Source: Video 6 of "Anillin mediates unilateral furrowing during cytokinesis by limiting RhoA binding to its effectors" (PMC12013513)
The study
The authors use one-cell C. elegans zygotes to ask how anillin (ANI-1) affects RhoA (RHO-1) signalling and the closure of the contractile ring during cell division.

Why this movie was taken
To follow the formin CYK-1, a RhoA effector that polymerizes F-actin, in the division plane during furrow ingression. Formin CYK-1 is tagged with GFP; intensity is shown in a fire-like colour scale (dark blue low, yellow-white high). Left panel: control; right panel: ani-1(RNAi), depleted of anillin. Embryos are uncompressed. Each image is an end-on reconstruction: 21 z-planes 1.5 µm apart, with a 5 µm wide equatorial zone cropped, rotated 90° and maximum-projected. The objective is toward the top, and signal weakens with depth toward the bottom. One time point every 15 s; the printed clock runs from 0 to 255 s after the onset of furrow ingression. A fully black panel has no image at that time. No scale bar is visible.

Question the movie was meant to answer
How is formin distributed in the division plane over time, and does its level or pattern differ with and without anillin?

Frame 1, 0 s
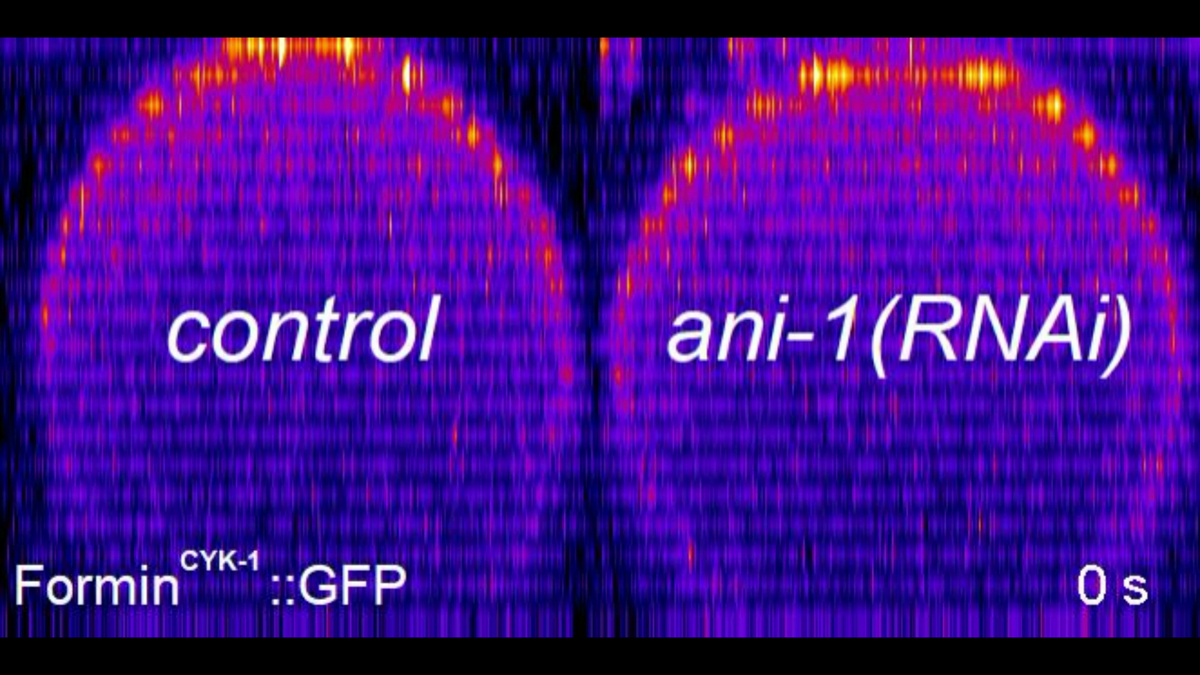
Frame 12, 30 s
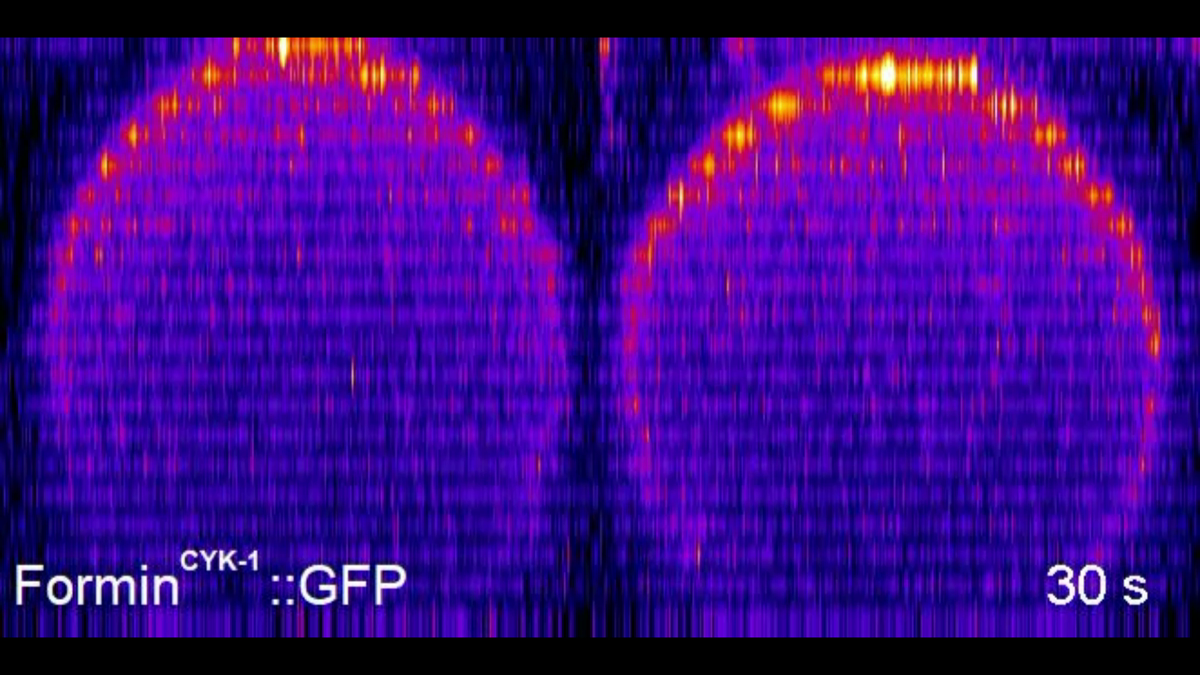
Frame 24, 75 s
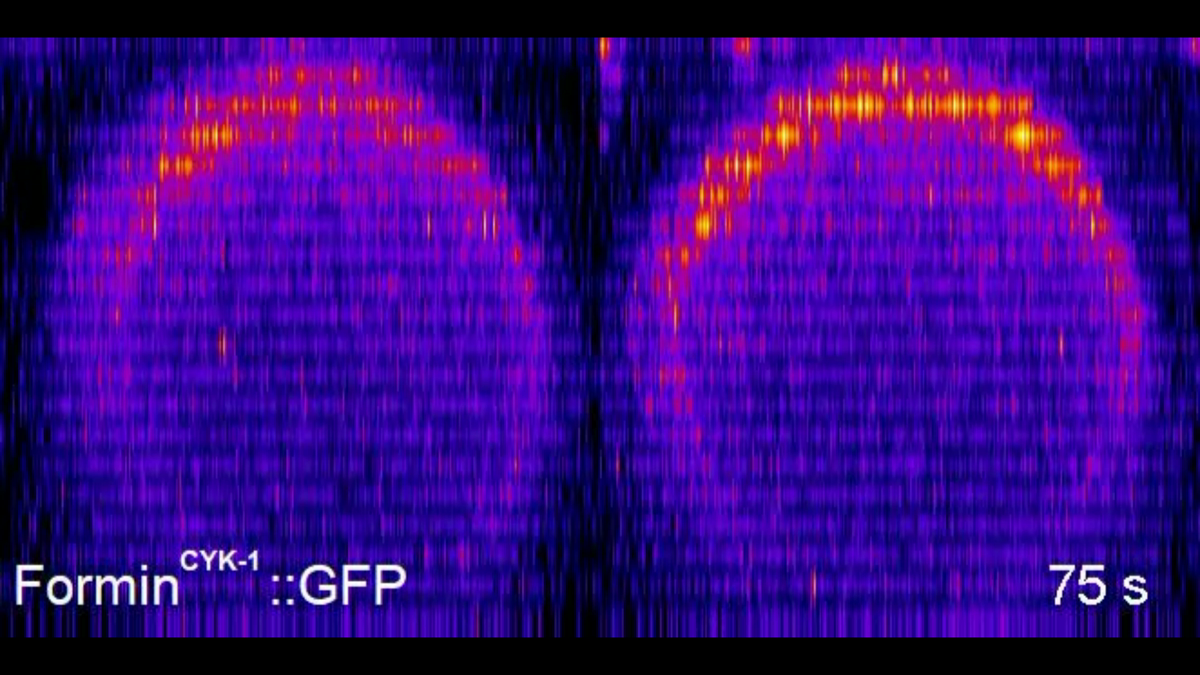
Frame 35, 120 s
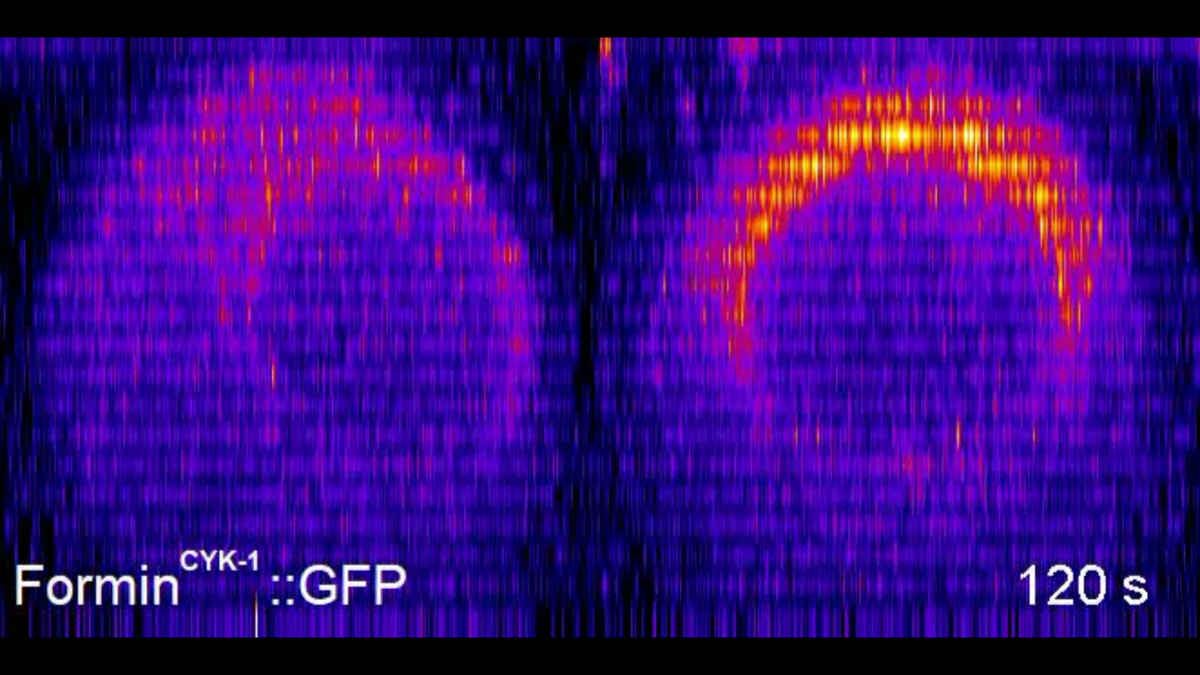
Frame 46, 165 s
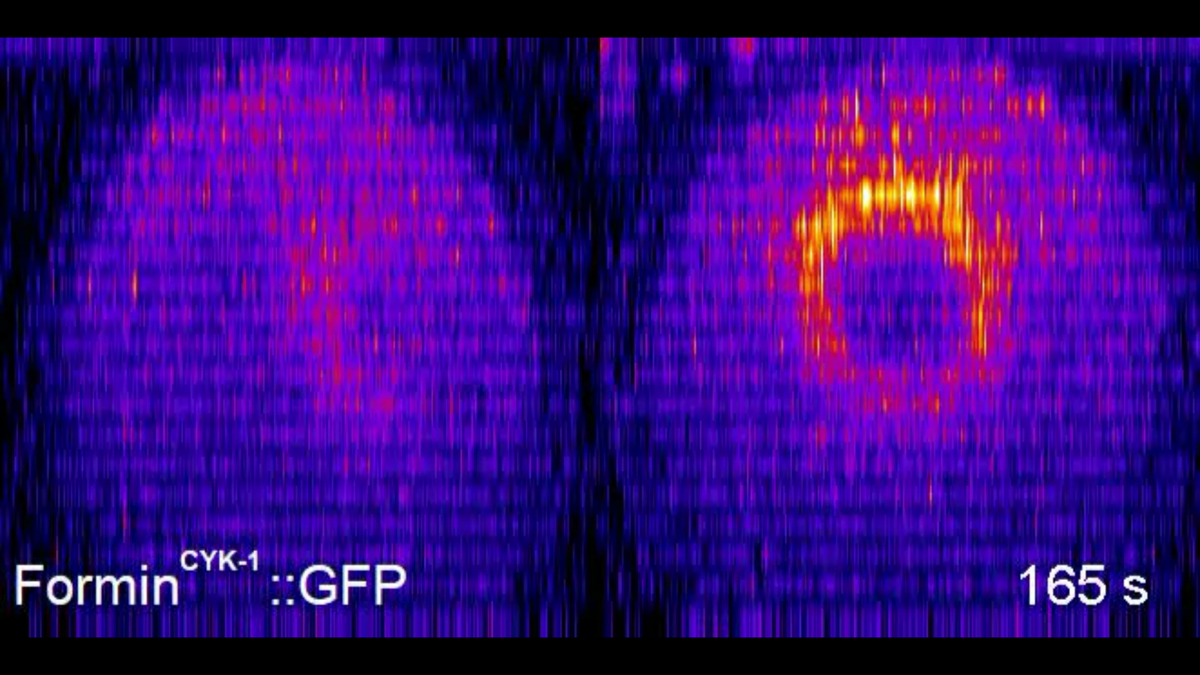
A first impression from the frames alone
Anillin-depleted ring gains formin while it is still wide. Frames: both rims start at similar CYK-1 strength. From about 30 s the depleted rim becomes stronger and more continuous, and the gap widens through 105 s while both rings are still wide. The diffuse signal inside the division plane looks similar in the two zygotes, which argues against simple over-expression. Knowledge: anillin binds RhoA and could have been a scaffold for ring proteins. Inference: anillin limits RhoA-dependent formin recruitment or retention, by competing for active RhoA, aiding its inactivation or aiding formin release. This is probably the study's central result, so its value is high but its novelty within the paper is low.

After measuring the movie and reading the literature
Without anillin, the division ring holds more formin
In the one worm zygote shown without anillin, the closing division ring carries about 1.4 times (wide ring) to over 2 times (half-closed ring) as much of the actin-making protein formin as the one control at similar ring size, a difference the source paper already reports across many embryos.

Anillin binds active RhoA in the cytokinetic ring, so its loss could weaken or strengthen RhoA output. In the one pair of zygotes shown, formin points to strengthening. What the movie cannot test comes first: active RHO-1, formin turnover and total formin protein are not measured here, and I found none of them in the parts of the paper I read.

At the same depth the flanks are alike at furrow onset (29 units above interior in the control, 33 in the depleted zygote), differ by 30 s (26 vs 40) and differ most at 105 s (19 vs 47). A separate disc fit at matched radius gives 1.4-fold when the ring is wide and 2.3-fold when smaller. Interior signal is steady at about 42 and 45 units, so bleaching, display gain or more free formin are unlikely. The observation is confirmed, 1 of 1 pair.

Some measurements qualify it. The whole upper rim is already 1.2 to 1.36 times stronger at onset, although the control's cap is clipped. The row measure shows the control fading, but two other measures do not, so I withdraw that as a finding.

The other end-on movies help, with limits. Total RHO-1 at matched radius is close to equal when the ring is half closed (53 vs 57), against formin's 2.3-fold, but is 1.35-fold higher in the wide depleted ring. Early formin excess in this pair is therefore not specific; the later excess is. Myosin is raised at most matched radii, up to 2.5-fold, but the panels differ in interior signal and the late flanks reverse.

The paper settles the status. It states that ring formin rises after ani-1(RNAi), citing this movie, and plots about 1.55-fold at 50% constriction in 19 and 14 embryos. Cortical formin is raised before furrowing in 13 and 10 embryos. RHO-1 level and recovery are unchanged, and an anillin C-terminus with the RhoA-binding domain restores ring myosin. The authors infer that anillin blocks the effector site of active RHO-1, one of the first reader's three routes. I consider it most likely, but it is inferred; slower disassembly remains possible. Human work has anillin promoting a formin, the opposite direction.

Verdict: a real observation and a reasonable interpretation that are the paper's own result. The only remainder, an excess that grows as this one ring closes, needs many embryos.

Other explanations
1. Slower actomyosin disassembly, or longer formin retention, without anillin. For: a reviewer raises it; in this pair the excess grows with closure. Against: a C-terminus lacking actin- and myosin-binding domains restores ring myosin, and cortical formin is raised before furrowing. Not tested by formin bleaching. About 20% as main cause.

2. Anillin promotes RHO-1 inactivation. Unchanged total RHO-1 does not exclude it. About 10%.

3. More CYK-1::GFP overall. Interiors differ by 6-7% and do not diverge, which argues against it; no CYK-1 blot found. About 3%.

4. Geometry: the control ring closes off-centre and depth dims signal. The same-row and radius-matched gaps persist, and RHO-1 under the same geometry gives about 1x at R 160 and 110. Less than 5% as sole cause, but it may contribute to the early 1.4x.

5. Bleaching or display scaling. Stable interiors. Less than 3%.

6. Chance choice of embryos. Does not explain the direction (Fig. 5 B) but may explain why this pair exceeds the published mean.

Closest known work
Nearest: PMC12013513, the source paper (opened): same result, same movie, with counts, statistics and mechanism. What is left as new: only the time course in one pair. It cites Lebedev 2023 (equatorial formin at 180 s after NEBD), Hsu 2023 and Maddox 2007 (ring myosin) and Jordan 2016 (ring F-actin); my searches did not find these and I did not open them.

PMC5691081 (passages opened): in human cells anillin promotes RhoA-dependent activation of formin DIAPH3, opposite direction.

PMC6063732 (passages opened): per-length ring myosin and anillin rise during closure in worm zygotes; formin level not found in the passages.

PMC10709429 (passages opened): anillin knockdown makes closure symmetric; no formin level found in the passages.

PMC7575755 (abstract only): actomyosin and anillin-septin sub-networks, related to rival 1.

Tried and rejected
Rejected as explanations: spliced or repeated frames, saturation, bleaching or panel gain, depth, ring size.

Rejected among my own claims: control rim fading as half of the gap, seen by rows but not by circle or disc fits; the R 108 match; 'RHO-1 shows none' as an absolute statement, since it is 1.35x at R 240 and bulk RHO-1 signal is higher in the depleted zygote after 135 s, when the control ring has nearly closed.

Myosin caveats: interiors differ between panels (26 vs 36); normalised to interior, the depleted rim is lower at 0 s (0.57 vs 0.86) and at 105 s (1.41 vs 1.84), though the row method's interior is contaminated by the ring late; matched-radius flanks reverse at R 100-110 (77.6 vs 60.2).

Methods that failed: a check crashed; a check stopped in Video 7 after 75 s; several control disc fits in a check.

